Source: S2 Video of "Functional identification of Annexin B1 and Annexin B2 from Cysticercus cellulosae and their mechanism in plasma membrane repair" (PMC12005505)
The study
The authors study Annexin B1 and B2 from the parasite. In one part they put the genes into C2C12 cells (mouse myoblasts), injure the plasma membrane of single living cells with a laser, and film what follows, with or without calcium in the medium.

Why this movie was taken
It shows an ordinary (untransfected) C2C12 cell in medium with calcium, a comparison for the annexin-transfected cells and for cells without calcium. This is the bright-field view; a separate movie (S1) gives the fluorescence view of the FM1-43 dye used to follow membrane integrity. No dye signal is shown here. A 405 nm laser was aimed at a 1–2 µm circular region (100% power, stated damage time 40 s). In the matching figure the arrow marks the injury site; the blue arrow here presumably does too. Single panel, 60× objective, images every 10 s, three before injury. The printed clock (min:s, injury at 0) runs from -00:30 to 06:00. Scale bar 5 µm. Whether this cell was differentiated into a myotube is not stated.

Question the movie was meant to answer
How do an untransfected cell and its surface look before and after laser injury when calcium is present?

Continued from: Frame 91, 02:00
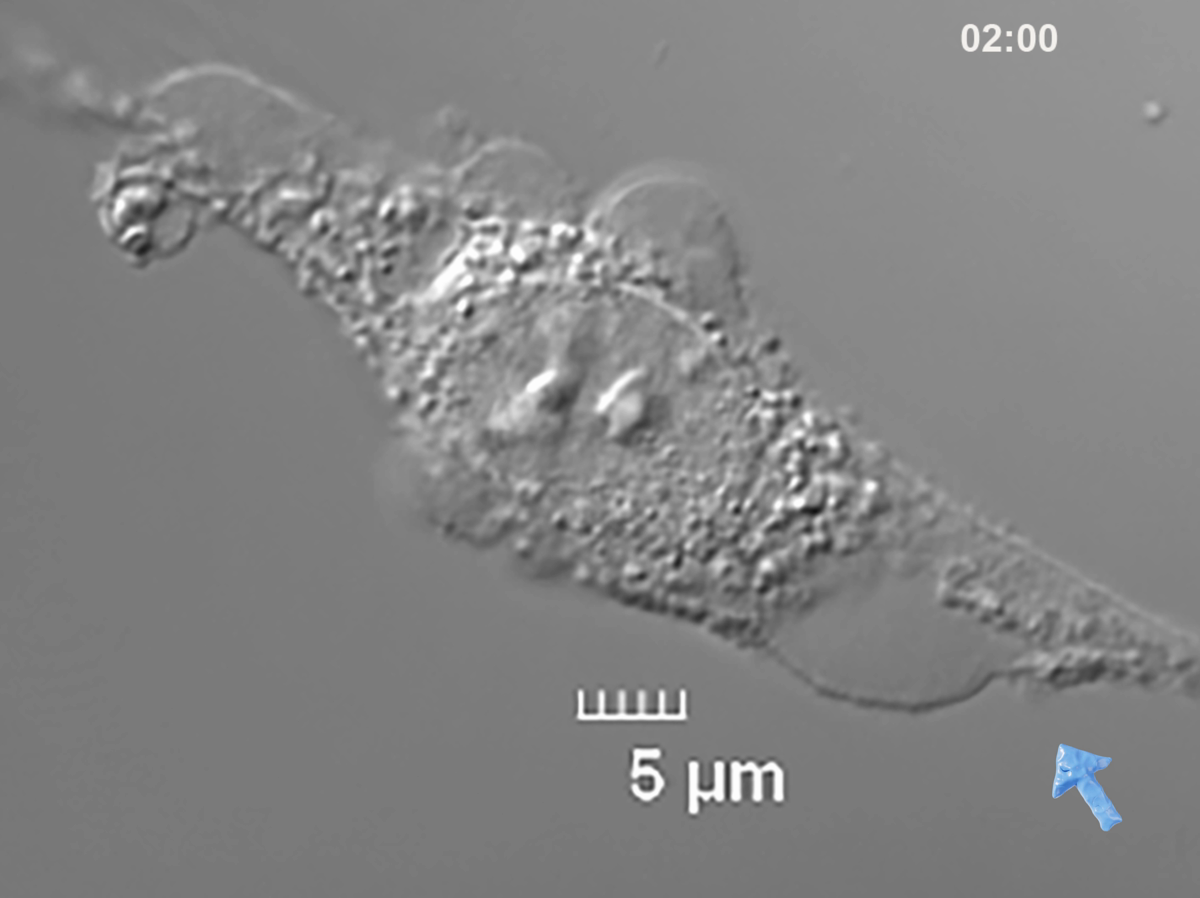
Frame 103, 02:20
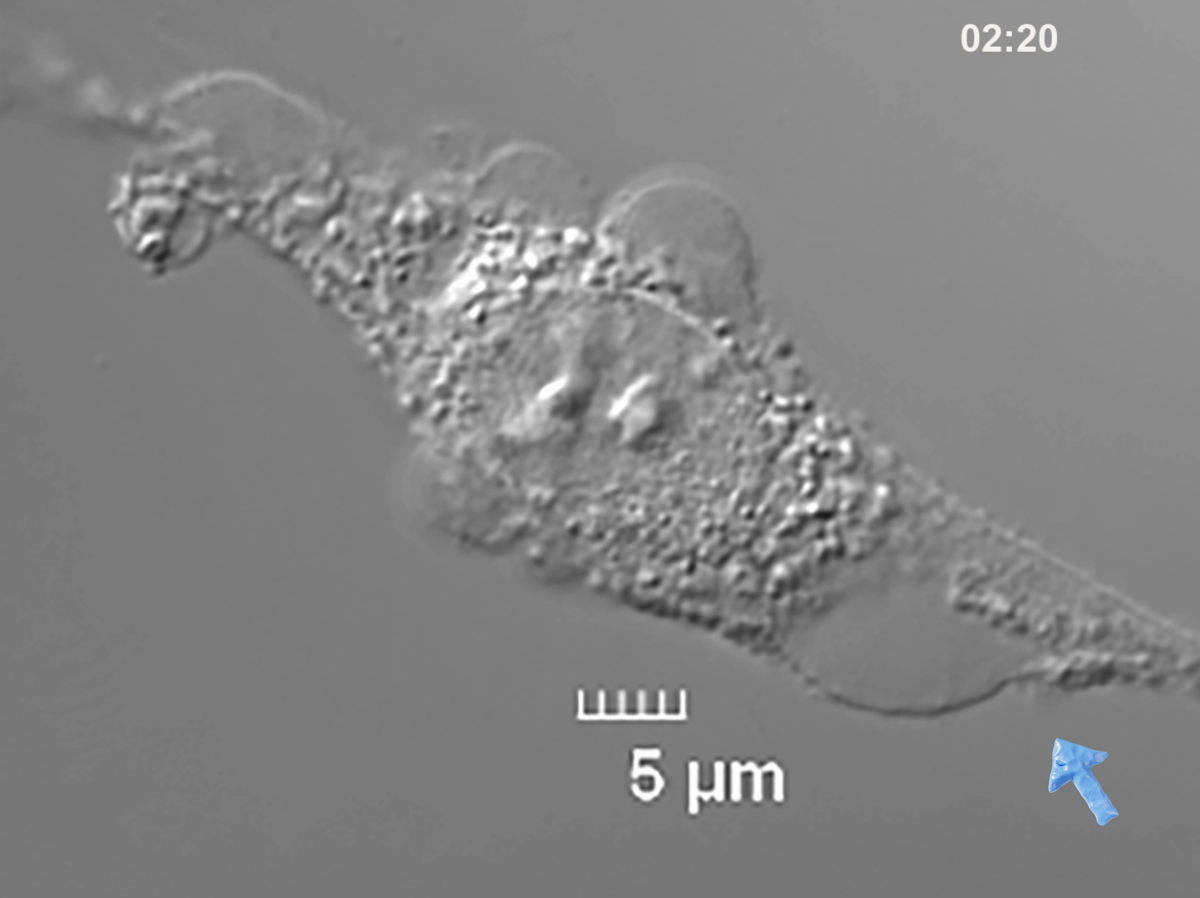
The cell has entered a slower phase in which it goes on shortening gently while keeping its redistributed cytosol in the blebs. Measured against the nucleoli, the rounded body on the far process moves only about 0.3 µm further inward, while the clear dome beside it narrows at its base and becomes more arched. Contraction or loosening adhesion probably brings the ends of that membrane closer together, so the same contents bulge more.

The bulge on the opposite flank of the nucleus seems slightly fuller, by a few tenths of a micrometre at most, though its soft edge leaves this uncertain. The largest bleb mostly travels with the cell, neither growing nor retracting, so its cortex has not visibly begun to pull it back. The wound-side dome keeps its refilled curve, which fits restored local pressure but does not prove resealing.

The knobbly body noted near the smaller bleb has faded, so its earlier appearance may have been a focal effect rather than new budding. The nucleus remains intact.

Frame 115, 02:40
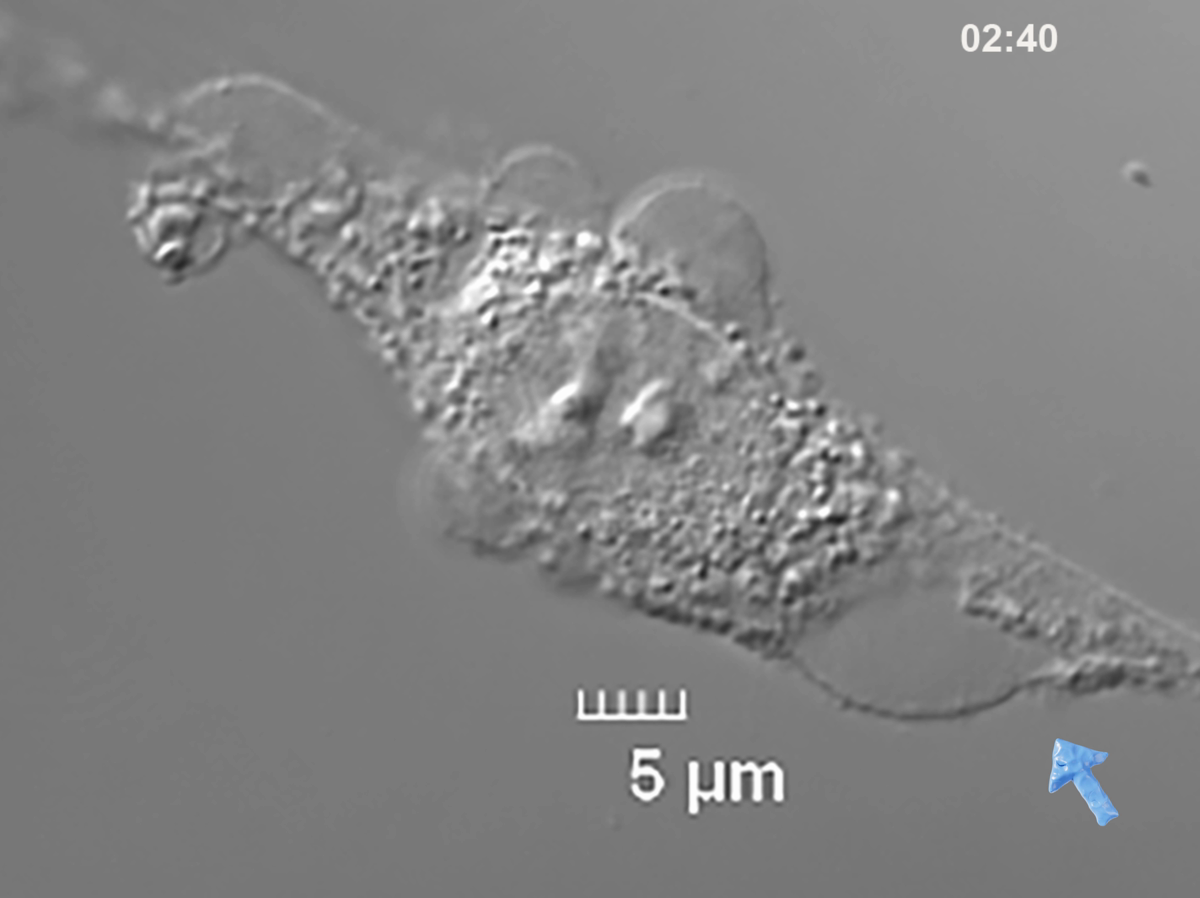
The cell is now mostly holding its new shape, and its response has slowed further. Over these 20 s the nucleus, the largest bleb and the dome beside the wound all slide together by about 0.6 µm. Stage drift or gentle traction from the wound-side process could cause this shared movement. The far process does more, as its granules close on the nucleoli by about 0.2 µm and its rounded body by 0.3 µm, so any residual contraction is weak.

The largest bleb has not retracted; its top stands about 0.2 µm higher than at 01:30. Pressure therefore still slightly exceeds surface resistance, or just matches it, with no sign that actomyosin has started to pull the bleb back. The wound-side dome stays convex, so the fluid that refilled it is being retained there, consistent with resealing but not proof of it.

The knobbly body near the smaller bleb briefly sharpens into a thin loop at 02:30, then blurs. It is therefore probably a real, mobile membrane protrusion or vesicle passing through focus, rather than merely a focal effect as I suggested. The nucleus remains intact.

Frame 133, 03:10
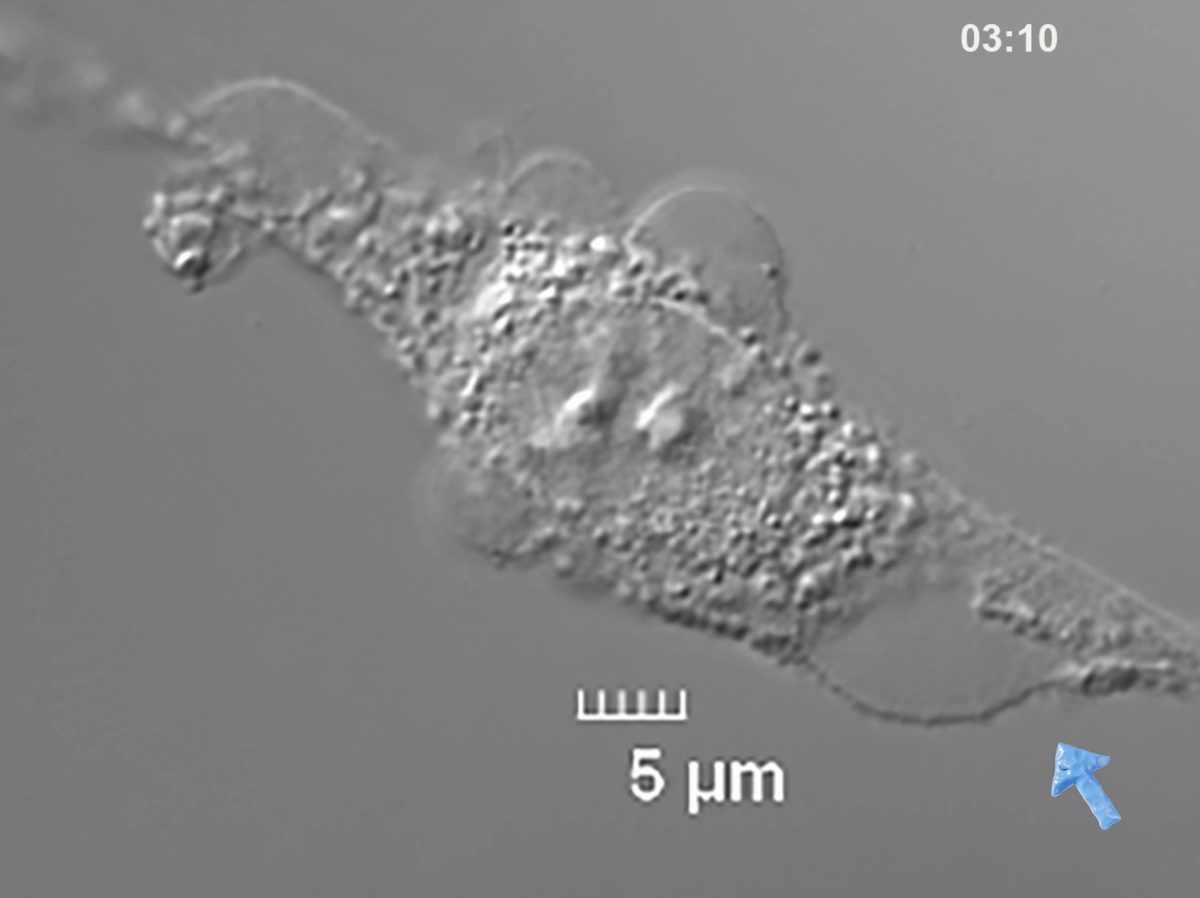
The cell's largest bleb is still creeping outward rather than giving ground. Measured against the nucleoli, its top rises by about 0.2 µm over these 30 s, close to the limit of measurement but in line with its slow growth since 01:30. Pressure inside the bleb therefore still slightly exceeds what its membrane and any new cortex can resist. In other cells, retraction follows once actin and myosin reassemble beneath the membrane, and nothing here shows that step.

The dome beside the wound stays convex and keeps its depth. The fine knobs along its free edge, present since 01:40 on the side toward the nucleus, now run along most of it, giving a scalloped outline. Patches of membrane still tied to cortex, or slight slack as the dome's base shortens, could produce them. Since depth is unchanged, they do not show pressure loss.

The far process keeps shortening, its rounded body moving about another 0.2 µm closer to the nucleoli, so weak contraction or loosening adhesion continues. Fine membrane threads sharpen again beside the smaller bleb, supporting a real protrusion there. A tiny granule also appears at the largest bleb's rim. The nucleus remains intact; resealing is still undetermined.

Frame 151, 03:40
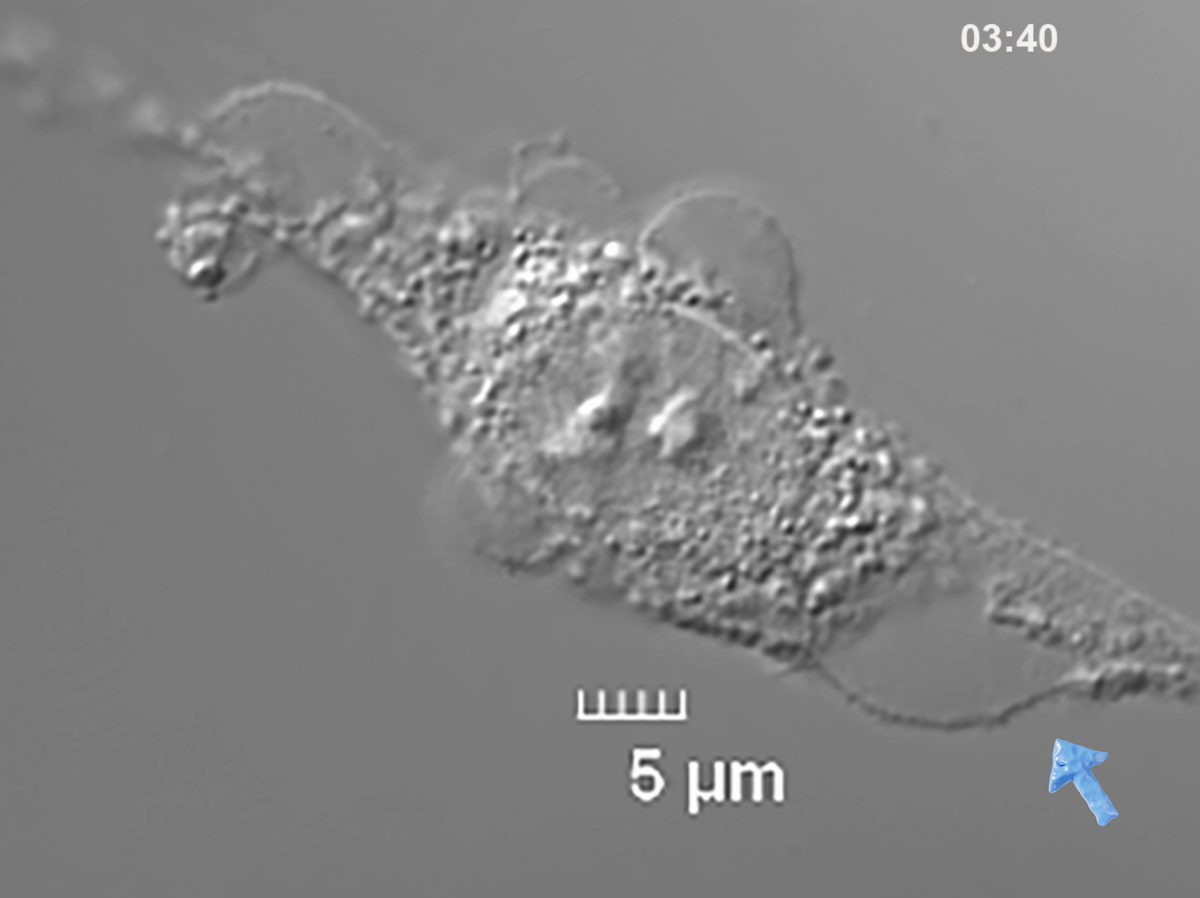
The cell is holding its blebs inflated rather than retracting them. Measured against the nucleoli, the largest bleb keeps the height it reached at 03:10, so the pressure in it and the resistance of its membrane are now closely matched. The wound-side dome stays convex, its edge still finely knobbed, and its depth changes by less than 0.1 µm. At its base toward the nucleus, one or two very fine threads now splay outward from the cell edge. They resemble retraction fibres, which adherent cells leave as their margin withdraws, though they are faint.

A tiny granule, seen at the largest bleb's rim at 03:10, lies within its outline at 03:30 and is lost from view before and after. If it is one particle inside the bleb, it is probably diffusing through fluid cytosol with little cytoskeletal mesh, though it could lie outside.

Beside the smaller bleb, the thread extends, carries a knob, then curls into a beaded loop. This supports a flexible membrane tether, perhaps material being shed, but no release is visible. The far rounded body moves another 0.1–0.2 µm closer to the nucleoli, so slow shortening continues. The nucleus stays intact; resealing remains undetermined.

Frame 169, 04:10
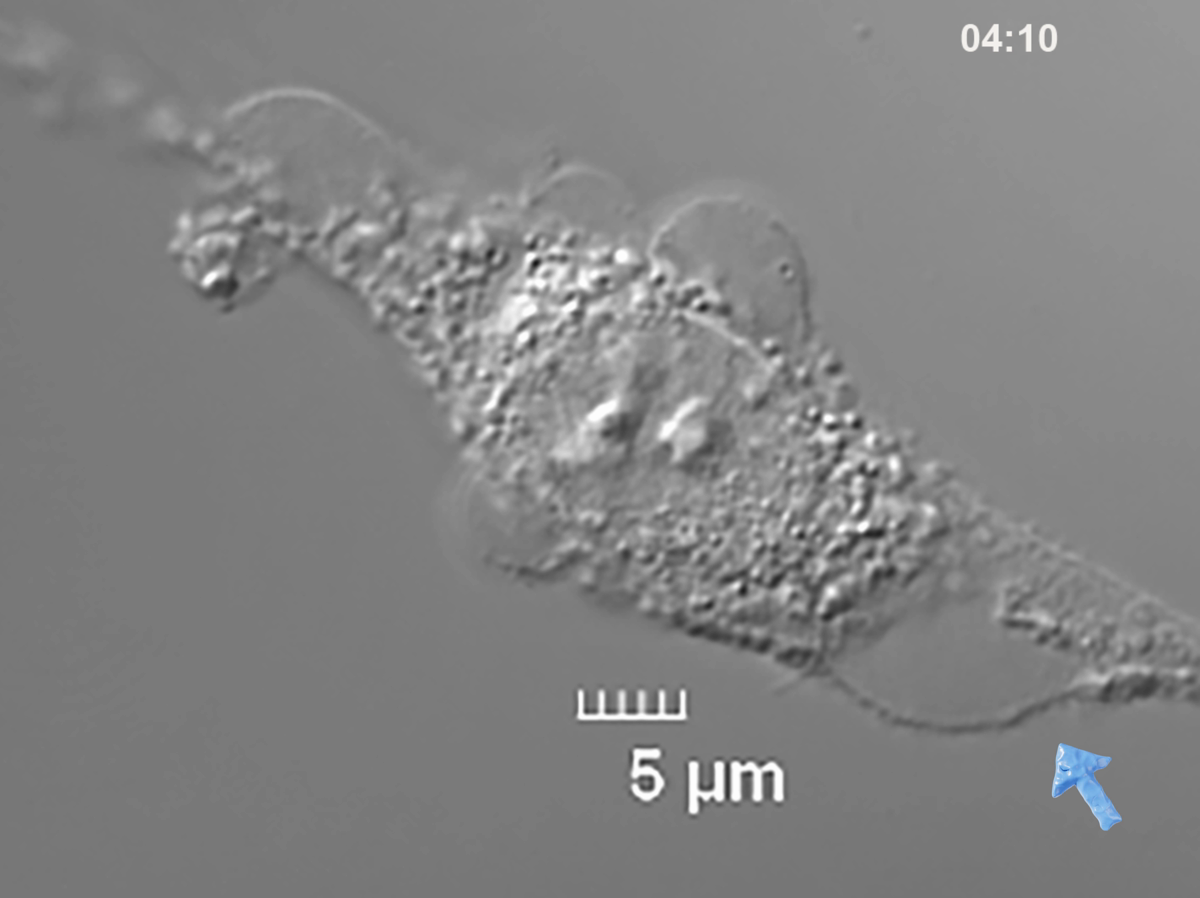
The cell is holding a near-steady state: its blebs neither grow nor retract, and its shortening has almost stopped. Relative to the nucleoli, the rounded body on the far process moves inward by only about 0.1 µm over these 30 s, little more than measurement error. Contractile pull has probably weakened or come into balance with the remaining attachments.

The largest bleb keeps its height, suggesting that pressure still matches surface resistance without an effective contractile cortex. The wound-side dome stays convex, at most 0.2 µm shallower. Sustained pressure fits a narrowed or closed hole, but does not show resealing.

A ring-like granule appears inside the largest bleb's outline, and another briefly over the smaller one. Loose cytoplasmic particles could be diffusing there, but particles also drift in the medium, so my placement of the earlier granule inside the bleb remains uncertain. Beside the smaller bleb, the tether straightens and then largely fades, leaving a small knob; detachment or movement out of focus could explain this. The nucleus remains intact.

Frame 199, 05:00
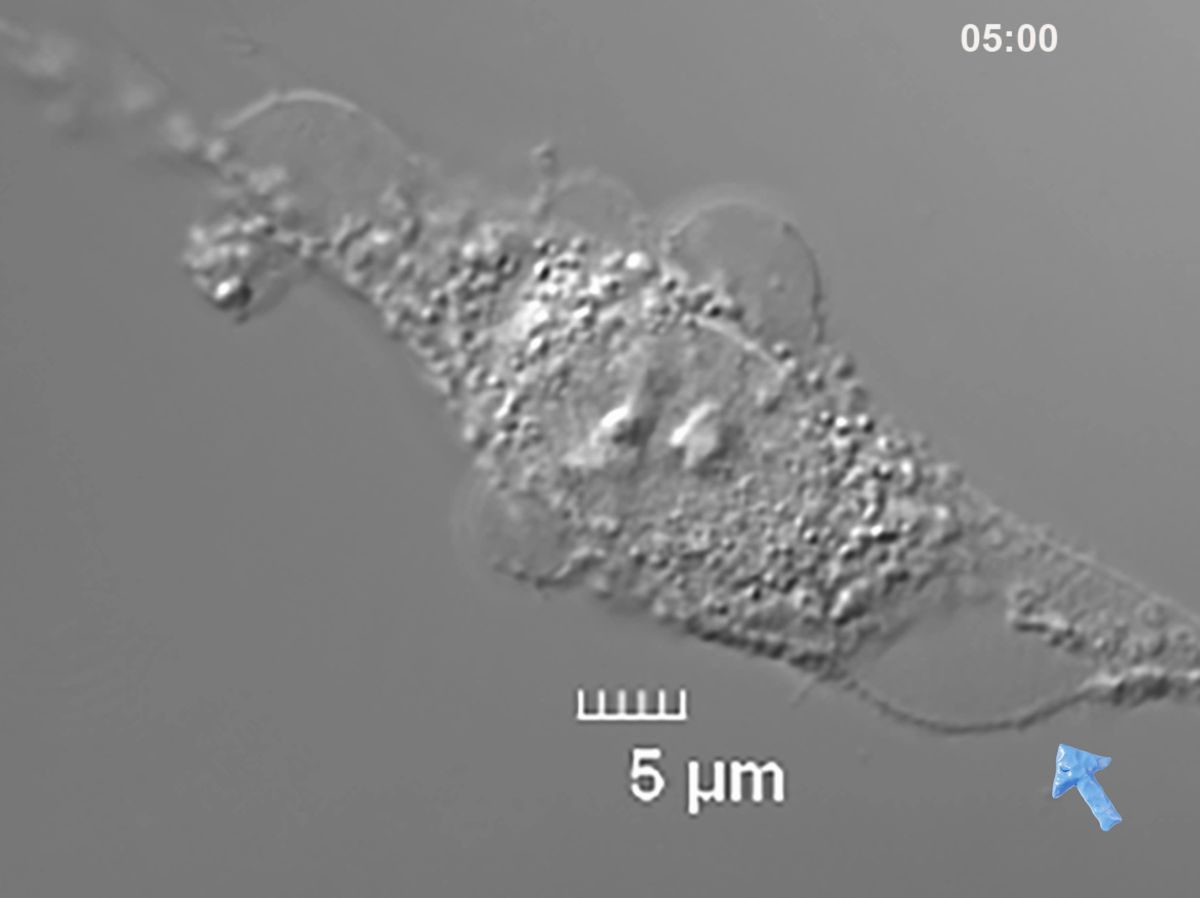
The cell is still in its plateau: it keeps its distant blebs inflated and has almost stopped shortening. The largest bleb moves with the nucleoli and keeps its height, and the far rounded body gains only about 0.1 µm on them, so pull and remaining adhesion are probably nearly balanced. The wound-side dome behaves differently. It is another 0.1–0.2 µm shallower, and since 03:10 it has lost about 0.25 µm in a steady trend, so it is probably giving up some of the fluid that refilled it. Slow leakage, or return of cytosol to the cell body, could explain this; neither can be separated here.

A granule lies within the largest bleb's outline from 04:10 to 04:40, shifting by roughly 1.5–4 µm per 10 s, before fading. If this is one particle, it diffuses almost freely, which suits fluid cytosol with little cytoskeletal mesh to trap it. At such steps separate particles could be confused, and one drifting above the bleb remains possible.

Beside the smaller bleb, the tether extends again and ends in a knob, so its earlier fading was probably movement out of focus, not detachment. The nucleus remains intact.

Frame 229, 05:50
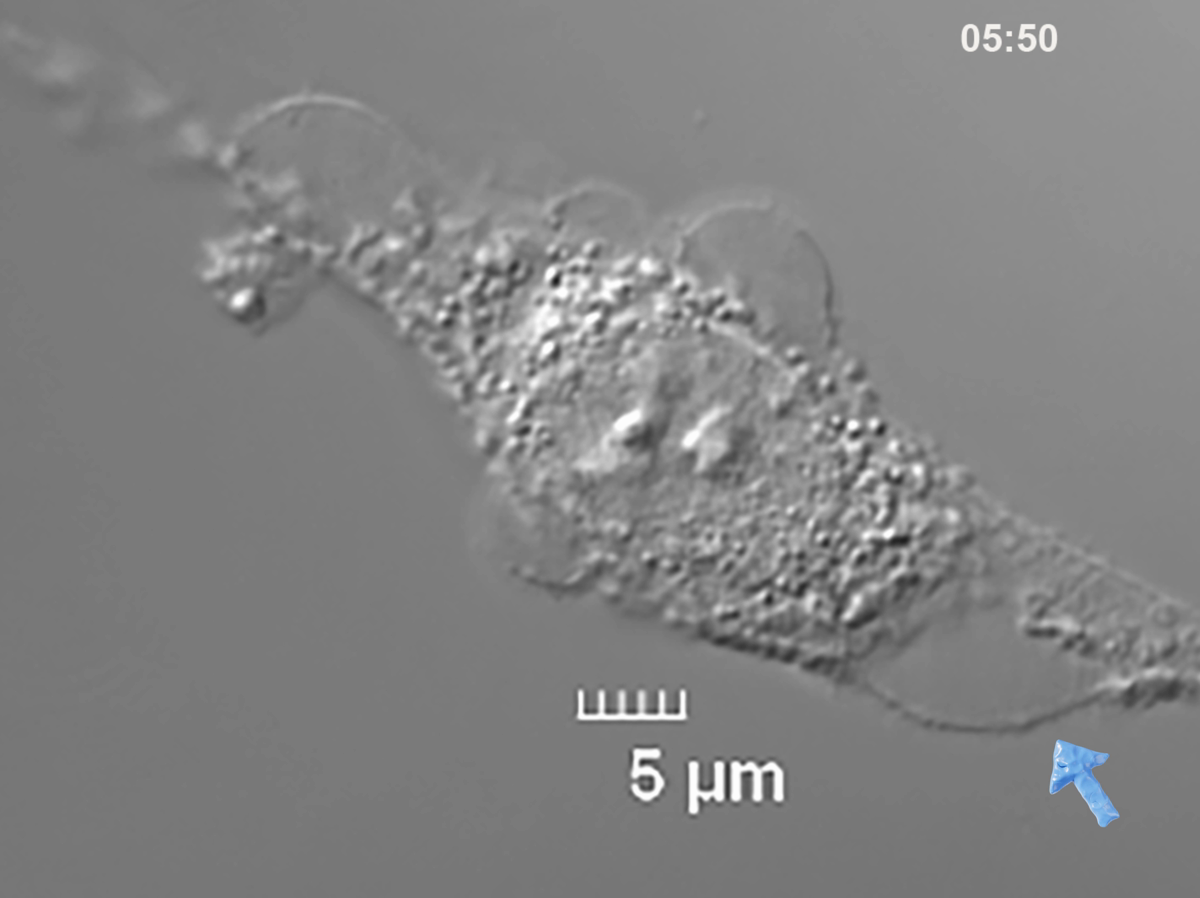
The cell keeps its distant blebs inflated nearly six minutes after wounding, and it is still shortening very slowly. Measured against the nucleoli, the far rounded body moves inward by roughly another 0.2 µm over these 50 s, and the granules of its process by about 0.1 µm. Weak contraction or slowly yielding adhesion probably persists.

The largest bleb keeps its height and width, so no effective contractile cortex is evident. Granules again change position within its outline between 05:20 and 05:40, then disappear, consistent with diffusion in fluid cytosol. The wound-side dome goes on becoming shallower, by another 0.1–0.2 µm. Its total loss since 03:10 now approaches 0.4 µm, although its base has not widened, so this is a real, slow deflation of the dome that the distant blebs do not share. A local leak, or cytosol draining back into the cell body, could cause it.

Beside the smaller bleb, the tether bends over and its knob seems to stand apart at 05:30–05:40; by 05:50 only a beaded stub remains. Shedding is possible, but the joining thread could lie out of focus, and a speck now in the medium cannot be traced to it. The nucleus stays intact; resealing remains undetermined.

